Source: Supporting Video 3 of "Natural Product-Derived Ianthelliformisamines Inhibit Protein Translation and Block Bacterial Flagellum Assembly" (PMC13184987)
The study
The authors look for the protein targets of these compounds in Escherichia coli and test what the derivative Ian-MPD-1 does to the bacteria, including their movement.

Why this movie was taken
It belongs to a set of microscopy tracking recordings: DMSO control, Ian-MPD-1-treated and a fliC mutant (fliC encodes flagellin, the main protein of the bacterial flagellum). The mutant is a comparison strain; no compound treatment is mentioned for it. It is a single panel: grey microscopy image of many bacteria, no fluorescent marker. Coloured lines drawn over it are paths from a Python tracking script; colours appear only to separate tracks. The frame number is printed on top (0 to 98). The paper gives 10 frames per second for 10 s. No scale bar is shown.

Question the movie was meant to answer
How do individual cells of this strain move over about 10 s, how far and in what directions?

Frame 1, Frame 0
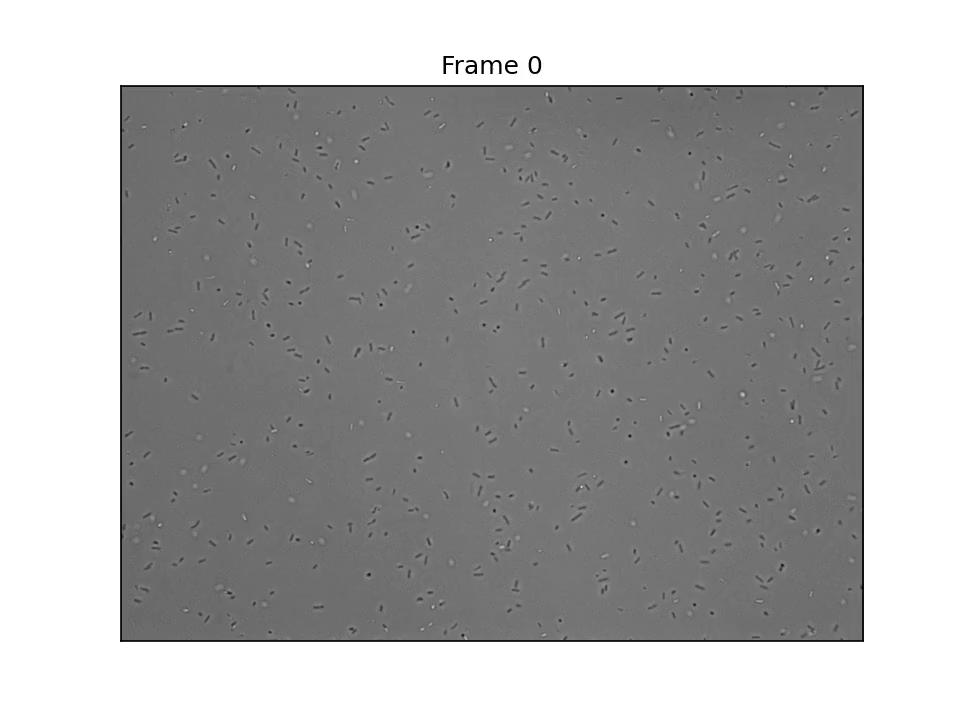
These are rod-shaped Escherichia coli cells suspended in liquid, and the movie asks how far each one travels when its propulsion is probably missing. In wild-type E. coli, the proton motive force across the inner membrane drives rotary motors, each turning a hook and a long helical filament built from thousands of FliC subunits. Counterclockwise rotation bundles the filaments and pushes the cell through a run of typically 20–30 µm per second; clockwise rotation of one or more motors loosens the bundle, and the cell tumbles to a new heading. Without FliC a motor can still be assembled but has no propeller, so a fliC mutant should only jiggle by Brownian motion or drift with any flow. It shows what loss of swimming looks like, for comparison with treated cells, if this file is indeed the mutant.

At the start, hundreds of cells lie scattered singly, with a few touching or end-to-end pairs, some possibly dividing. Their long axes point in all directions, so no common alignment suggests strong flow. Most are dark short rods; the round dark dots are probably rods seen end-on, and the pale, blurred ones cells at other depths. Filaments are too thin to see here, and with no tracks yet, motility cannot be judged.

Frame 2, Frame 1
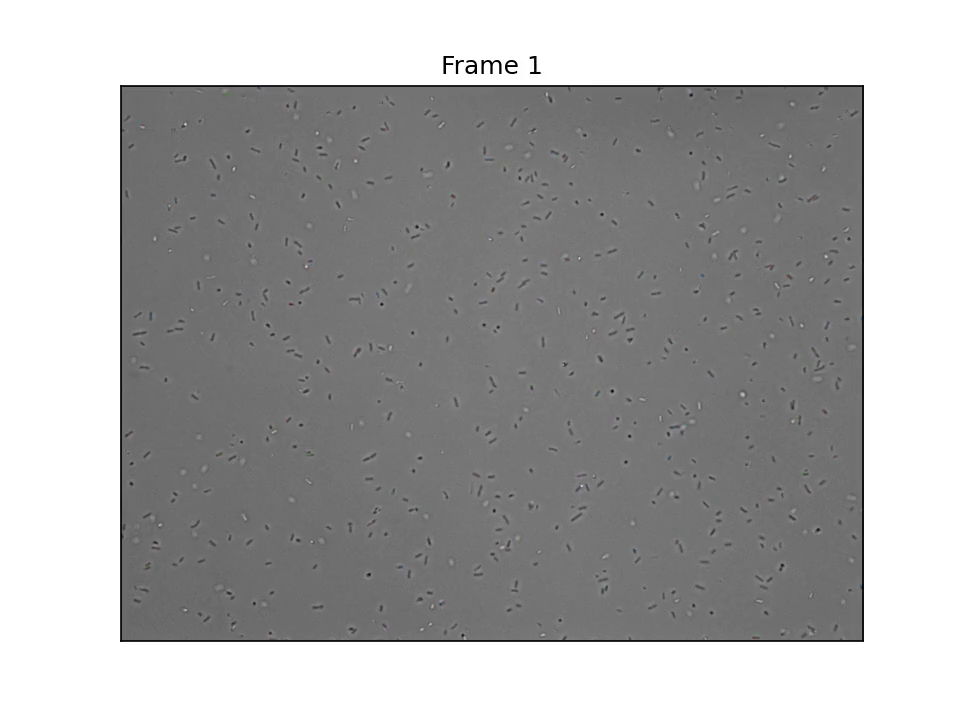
In the first tenth of a second the cells stay essentially where they were: the same rods, touching pairs and out-of-focus cells can be matched one to one, with nearly unchanged headings. A wild-type cell running at 20–30 µm per second would cover about 2–3 µm in this time, roughly one body length, and a field of such cells would already look rearranged. Here I see no clear step of that size, and the first track marks are only tiny specks lying on individual cells.

This fits cells without a working propeller. For a free E. coli-sized rod, thermal collisions with water should give a step of only a few tenths of a micrometre and a turn of around 10 degrees per frame, which is hard to see here. However, stalled motors or cells stuck to the glass would look the same, and one interval cannot separate these from slow swimming or weak drift.

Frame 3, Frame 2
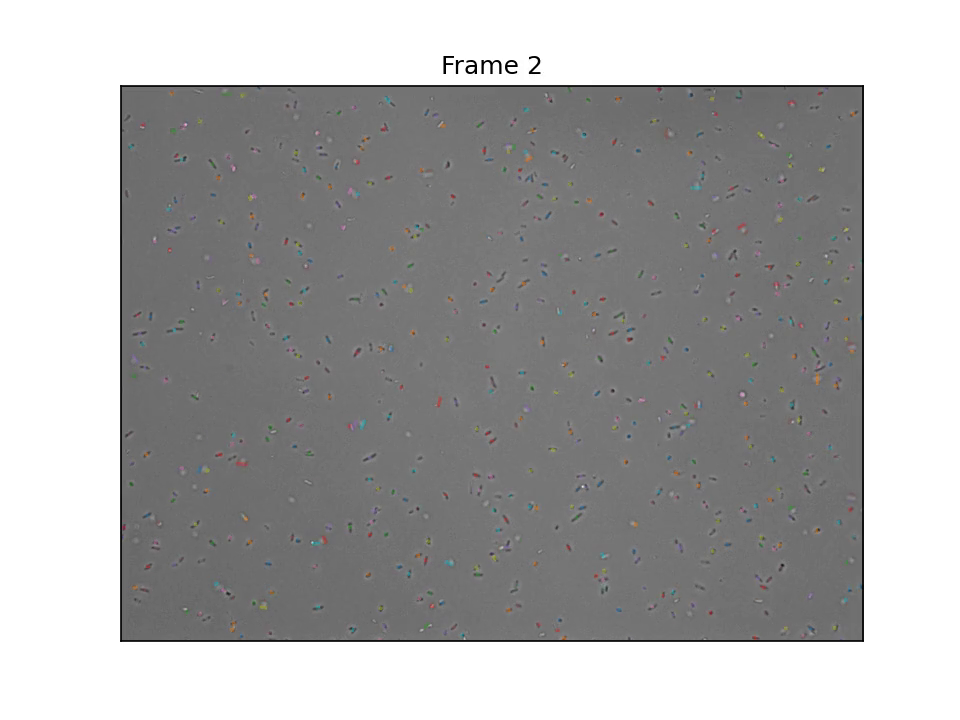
The cells still show no swimming: 0.2 s into the recording, dark rods and touching pairs can be matched one to one, with headings nearly unchanged. Wild-type runs at 20–30 µm per second would by now span 4–6 µm, two or three body lengths. Instead, most in-focus cells carry a track mark shorter than their own body, and the marks share no obvious direction, which argues against strong flow. The sudden spread of marks means the script now has enough positions to draw, not that cells started moving.

This remains what cells without a flagellar propeller should do, with Brownian jiggling as the probable source of any small steps. Broader marks lie on several pale, defocused cells. Their blurred outlines probably make the tracked centre wander, although cells freer of the glass could truly diffuse more. Attachment to the surface still cannot be excluded for the stillest rods.

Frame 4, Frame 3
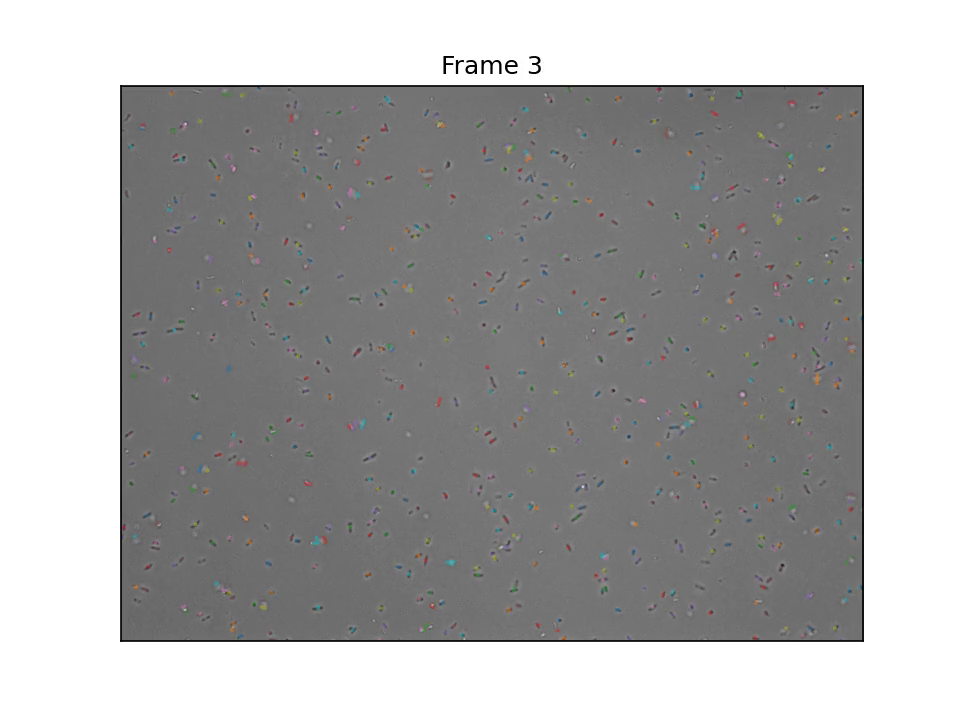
The cells again stay in place: 0.3 s in, the same rods lie beside the same neighbours, most with nearly unchanged headings, and most track marks still fit within a body length. A wild-type run at 20–30 µm per second would have carried a cell 6–9 µm by now, so sustained swimming is not seen among the cells I can match. Thermal motion grows only with the square root of time. A free E. coli-sized rod should therefore have wandered well under a micrometre or so, which fits these short marks but does not prove diffusion.

Most touching pairs hold their arrangement, probably because they are still joined after division or stuck together or to the glass. In one V-shaped pair, though, the shorter rod has swung about 30 degrees against its longer partner since the start. That is within thermal range for a loosely held rod, so these two are not rigidly joined. A few cells gain marks, mostly some that had none before; this probably reflects new detections by the script, perhaps helped by small changes in focus, rather than cells starting to move.

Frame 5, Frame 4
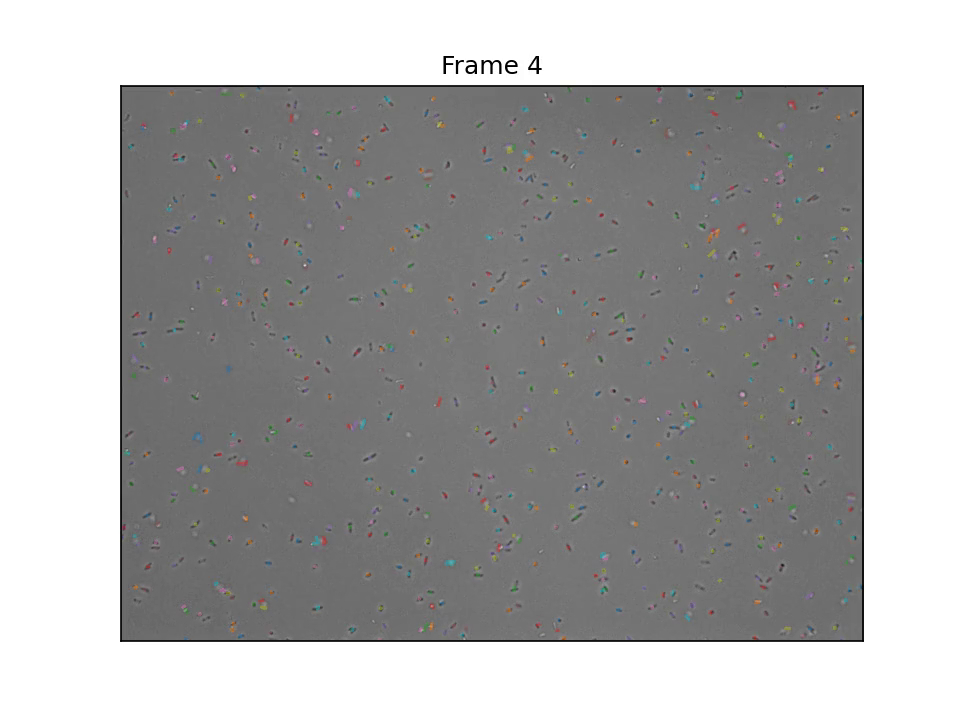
The cells still do not swim: 0.4 s in, the same rods and touching pairs sit beside the same neighbours, where a typical wild-type run would have covered 8–12 µm. At this scale water's drag dwarfs a bacterium's inertia, so a cell stops within a tiny fraction of its own length once thrust ends. Lasting stillness therefore means no effective thrust, as expected without flagellin filaments, although stalled motors or sticking to the glass would also fit.

The largest change is in a few marks. Around one group of close neighbours and pale, defocused cells, strokes lengthen or appear within this single interval, but no cell body visibly travels along them. The script has probably switched between adjacent cells or shifted its centre on a blurred outline; real jiggling of a loosely held cell could contribute. These strokes share no direction with the rest of the population, so they do not suggest flow.

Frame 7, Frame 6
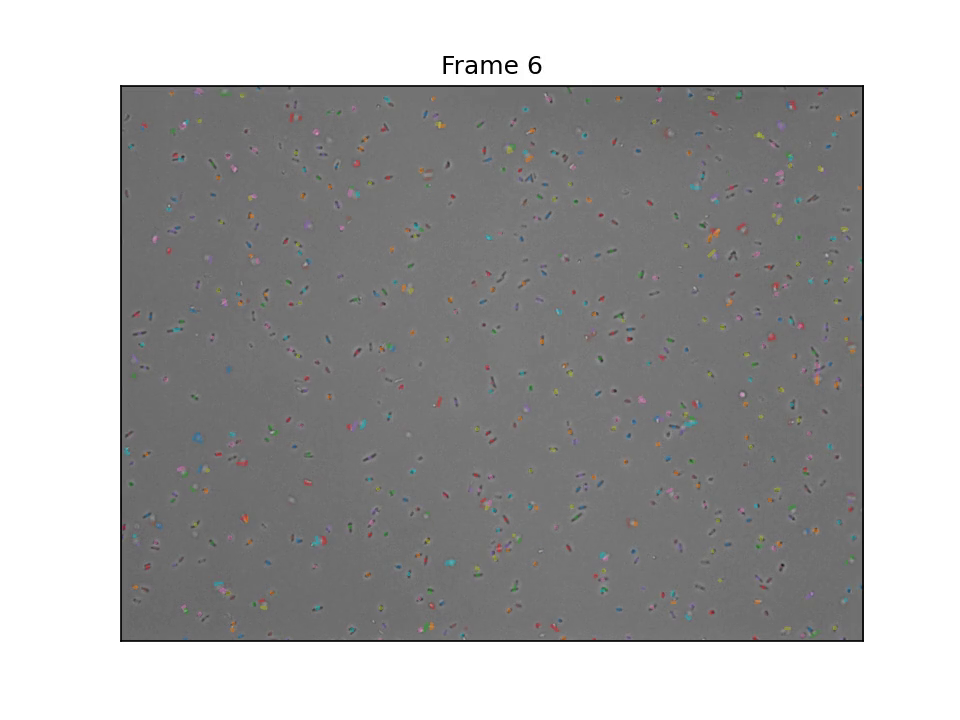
The cells are still not swimming: 0.6 s in, the same in-focus rods and touching pairs hold their places, though a typical wild-type run would by now have covered 12–18 µm. A few marks widen or appear, mostly on pale, defocused cells, while others shorten or vanish, and no cell body travels along them. This probably reflects the script's detection more than any change in the bacteria.

The rods' headings add a second clue. In wild-type E. coli, a cell caught on glass by one filament is spun by its own motor, often several turns per second. I see no in-focus rod sweeping round like that, as expected if cells lack filaments, although stalled motors or bodies stuck flat would also fit. A free rod should turn by roughly 25 degrees over 0.6 s from thermal motion alone, so the rods that keep their heading most closely are probably held or slowed by the glass.

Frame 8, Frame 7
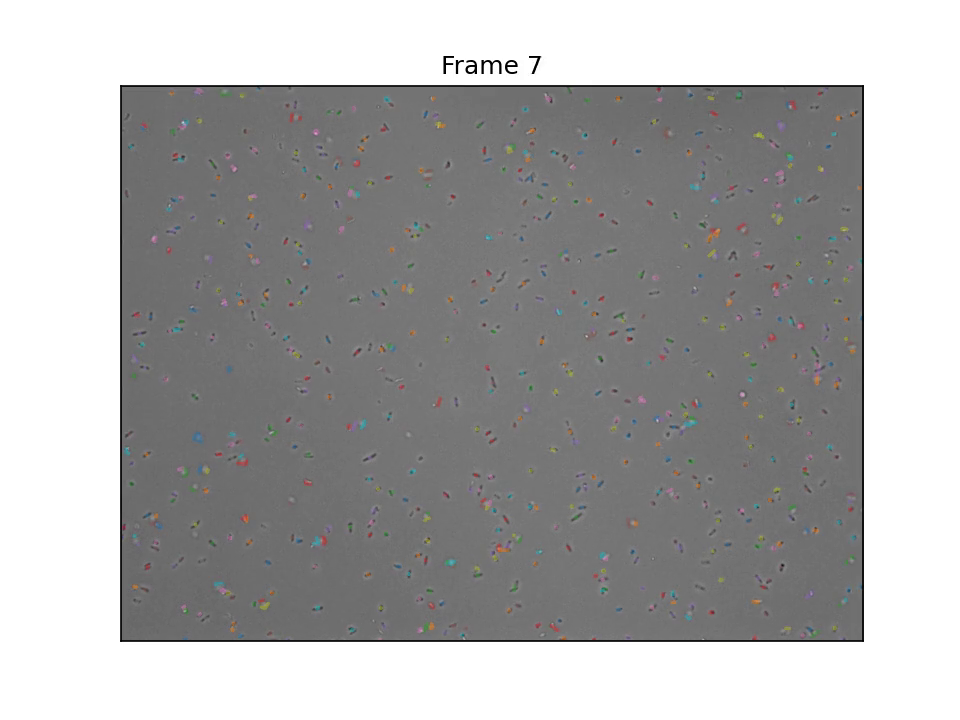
The cells again stay where they are: 0.7 s in, single rods, touching pairs and small clusters can be matched one to one, with no visible travel. A pause between runs cannot explain this across the population. In wild-type *E. coli*, tumbles typically last only about 0.1–0.2 s and separate runs of about a second, so in any short window most swimmers would be running. Stillness shared by nearly all cells therefore points to a common cause, such as missing filaments, stalled motors or widespread sticking to the glass, rather than to the signalling that switches motors between directions.

A few marks appear, vanish or lengthen, some of them beside pale, defocused cells or in a touching pair, without the bodies beneath them travelling. These probably reflect changes in detection, with perhaps a little thermal wobble. Jiggling and attachment remain unresolved over so short an interval.

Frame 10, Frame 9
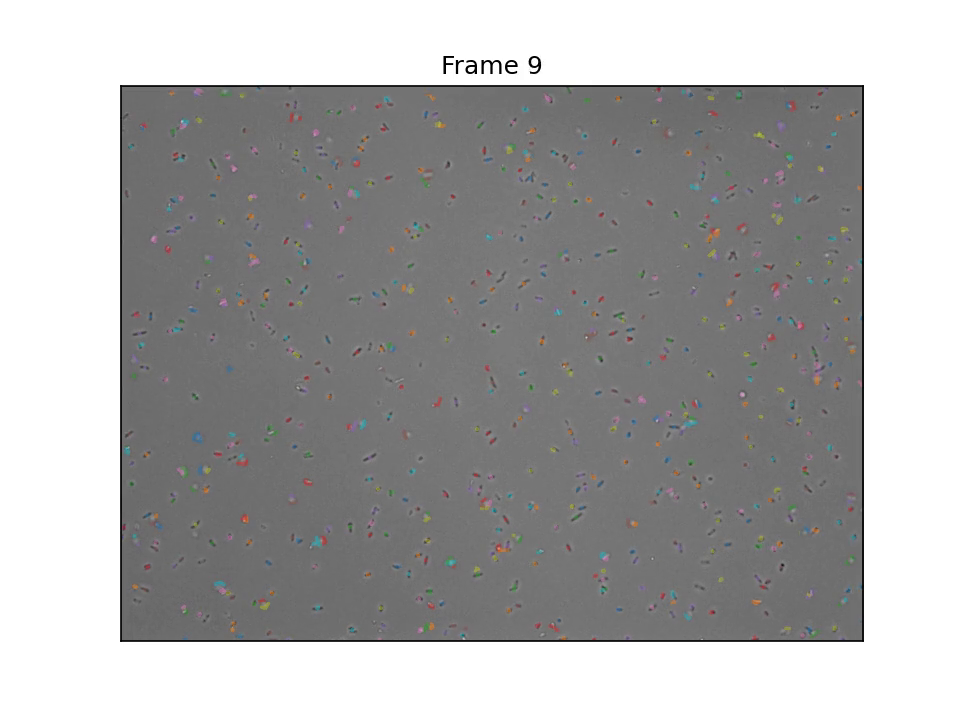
The cells still do not swim, but 0.9 s is long enough to show that some are loose: at least one round dark dot has tipped over into a short rod beside where it stood, as expected of a rod that had been seen end-on. About one rod in seven among those I can follow has turned by more than 30 degrees, while a quarter have kept their heading within about 2 degrees. Thermal rotation of free rods beside rods held by the glass would give this mixture. No rod travels along its axis; a wild-type run would by now have covered 18–27 µm.

Swimmers in a layer of liquid thicker than the focal plane also climb and dive, so they sharpen, blur and vanish within a second or so. Here most sharp rods stay sharp and the pale, defocused cells stay pale, so I see no sign of rapid vertical travel. The many sharp cells have probably settled near the glass.

Most bodies have moved less than a tenth of their length. Nearly all of the few that moved by a fifth or more went toward the same side of the field, a first hint of slow liquid drift.

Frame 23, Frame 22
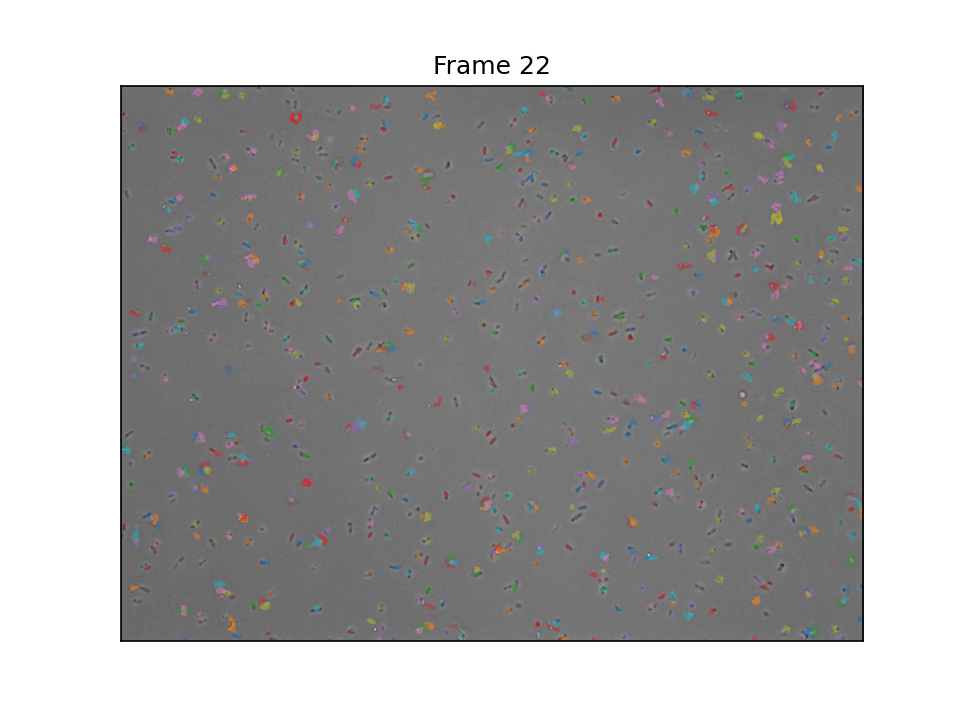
The loose cells are now being carried slowly in one direction while the held ones stay: at 2.2 s more cells carry tracks about one or two body lengths long, and most of the elongated ones run roughly sideways. About nine in ten of these have grown toward the same side of the field, at around a fifth of a body length per second. A shared direction that ignores each rod's heading points to liquid drift rather than propulsion; a wild-type swimmer could have covered 44–66 µm, even allowing for turns between runs.

Thermal motion shows too. Loose rods wander across the drift and keep turning, some between upright and flat. Random collisions with water should move a free, unpropelled rod about 1–2 µm in this time, less near glass.

About half of the isolated sharp rods remain within half a body length of their start, so they are probably held by the glass; the stage has not moved, because these rods show no common shift. Several broad, rounded marks ring pale cells that have not moved, so they mostly reflect blurred outlines. Missing filaments and stalled motors would still look alike.

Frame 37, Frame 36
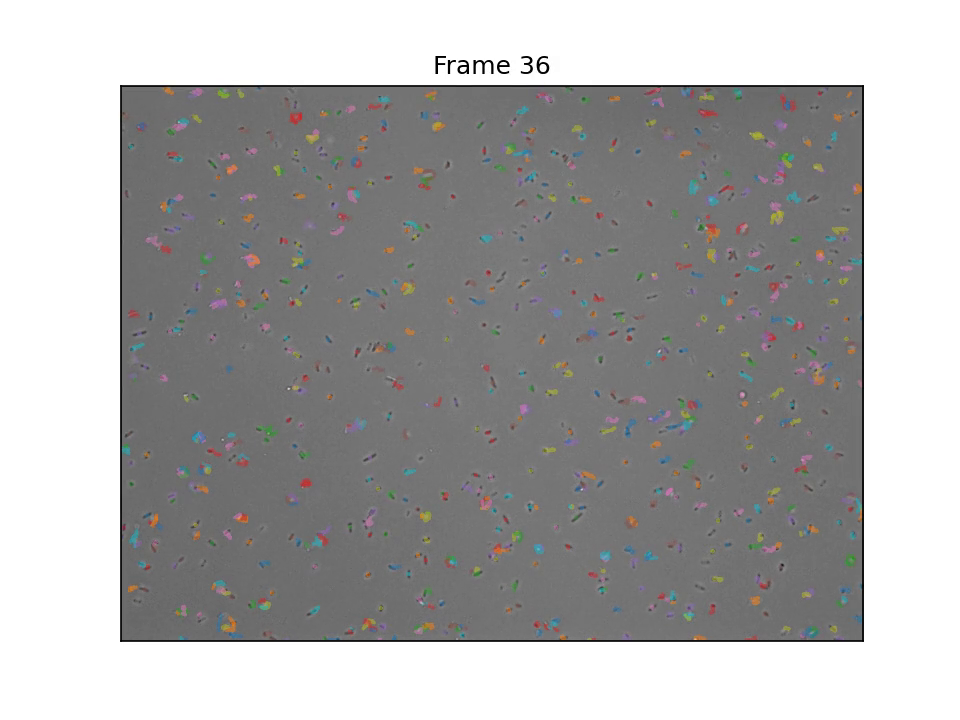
The loose cells keep drifting without swimming: at 3.6 s about twice as many tracks have stretched into strips as at 2.2 s. Most lie sideways, and about nine in ten have lengthened toward the same side of the field. Many still-held rods and several V-shaped pairs mark the original pattern around them.

Slow flow now outweighs diffusion for these cells. At about a fifth of a body length per second, drift carries a cell two thirds of a body length in 3.6 s, whereas the side-to-side wander of loose rods is only about a third. The wander across the flow spreads in proportion to the square root of time, as thermal motion should. Stage movement is excluded, because it would shift every cell equally, and about half of the sharp rods have not moved; these are probably held by the glass.

Neither process costs the cell energy, so neither reveals anything about viability or proton motive force: living cells without filaments and de-energised cells would look alike.

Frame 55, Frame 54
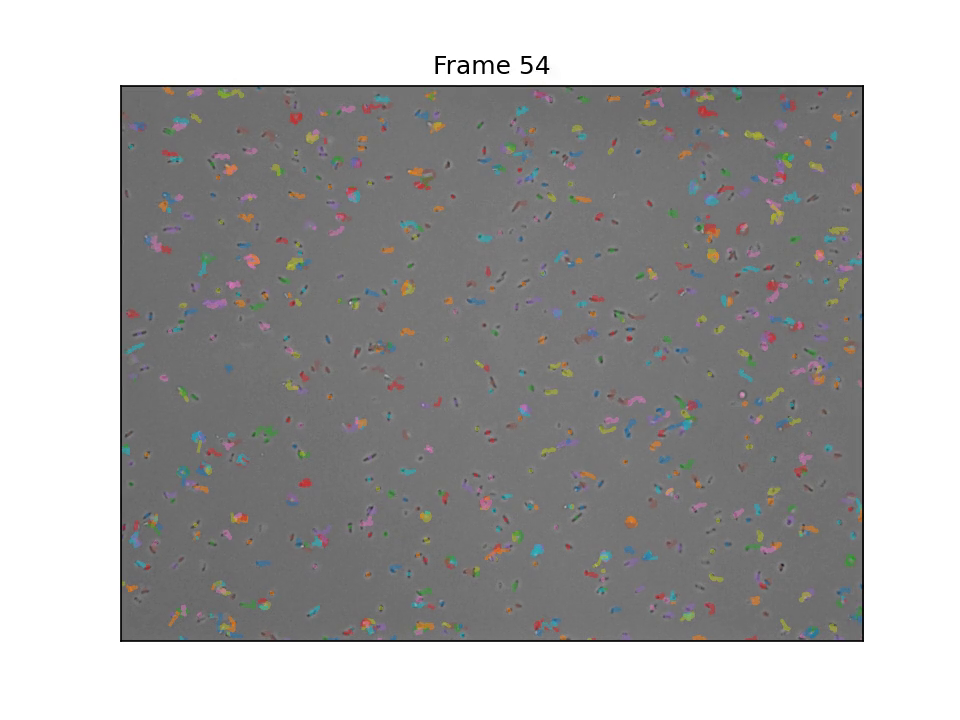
The loose cells continue to be carried the same way without swimming: at 5.4 s about seven in ten of the elongated tracks lie close to sideways, and well over nine in ten have grown toward the same side. A wild-type swimmer could have covered well over 100 µm of path.

Diagonal strips are a minority, and most of them still progress the same way, so they fit drift combined with thermal wander. The rods themselves point every way and turn as they go, so their own headings do not set the direction of travel. Some paths continue under a new track identity, so single tracks understate how far those cells went.

The V-shaped pair whose shorter rod was swinging at 0.3 s has rearranged: that rod has passed under its longer partner and now lies at its other end, while a third, drifting rod approaches from behind. Such neighbours are not joined sisters. Other V-shaped pairs and many sharp rods still barely move, probably held by the glass.

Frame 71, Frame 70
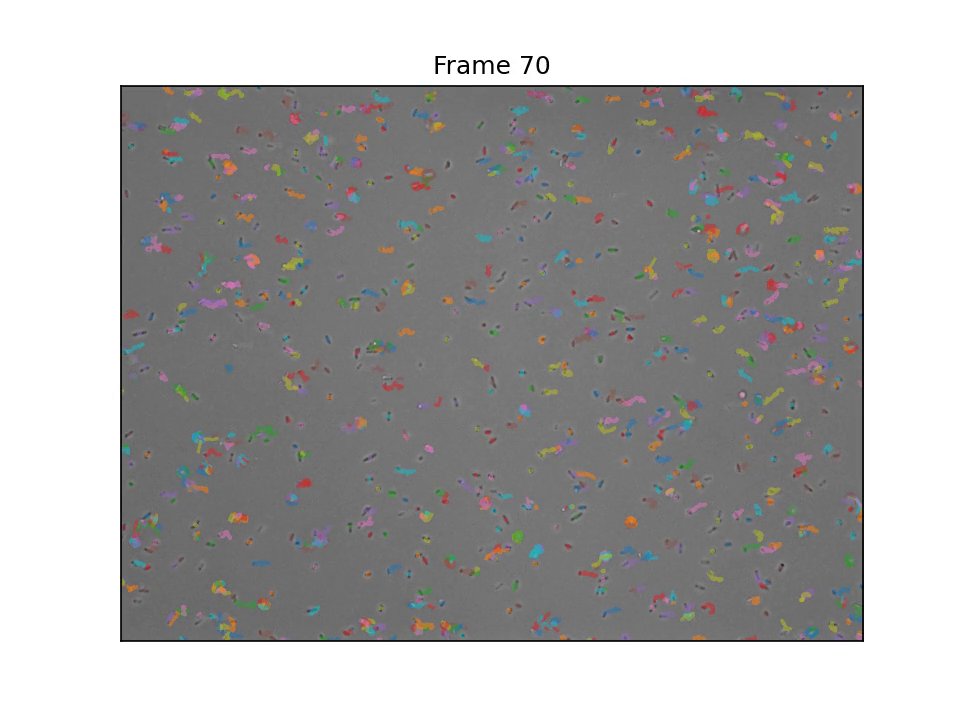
The loose cells still drift and none swims: at 7.0 s the strips have lengthened further toward the same side, at a rate that has not clearly changed since the start. Slow flow carries loose cells past attached neighbours, which stay in place.

That contrast separates the population by attachment. Nearly half of the isolated sharp rods remain within half a body length of their start. Some of these pivot through large angles about a nearly fixed point, as a cell held at one spot would. In *E. coli*, fimbriae mediate adhesion to abiotic surfaces (PMC7696039) and need no flagella, but their role here is a guess. Several rounded marks that hardly grow encircle pale cells that have stayed put, so their width says more about a blurred outline than about wobble.

The rearranged V-shaped pair has now come apart: the shorter rod is leaving on the downstream side of its longer partner, which stays. Other V-shaped pairs persist, so close contact alone does not tell which neighbours are joined or stuck.

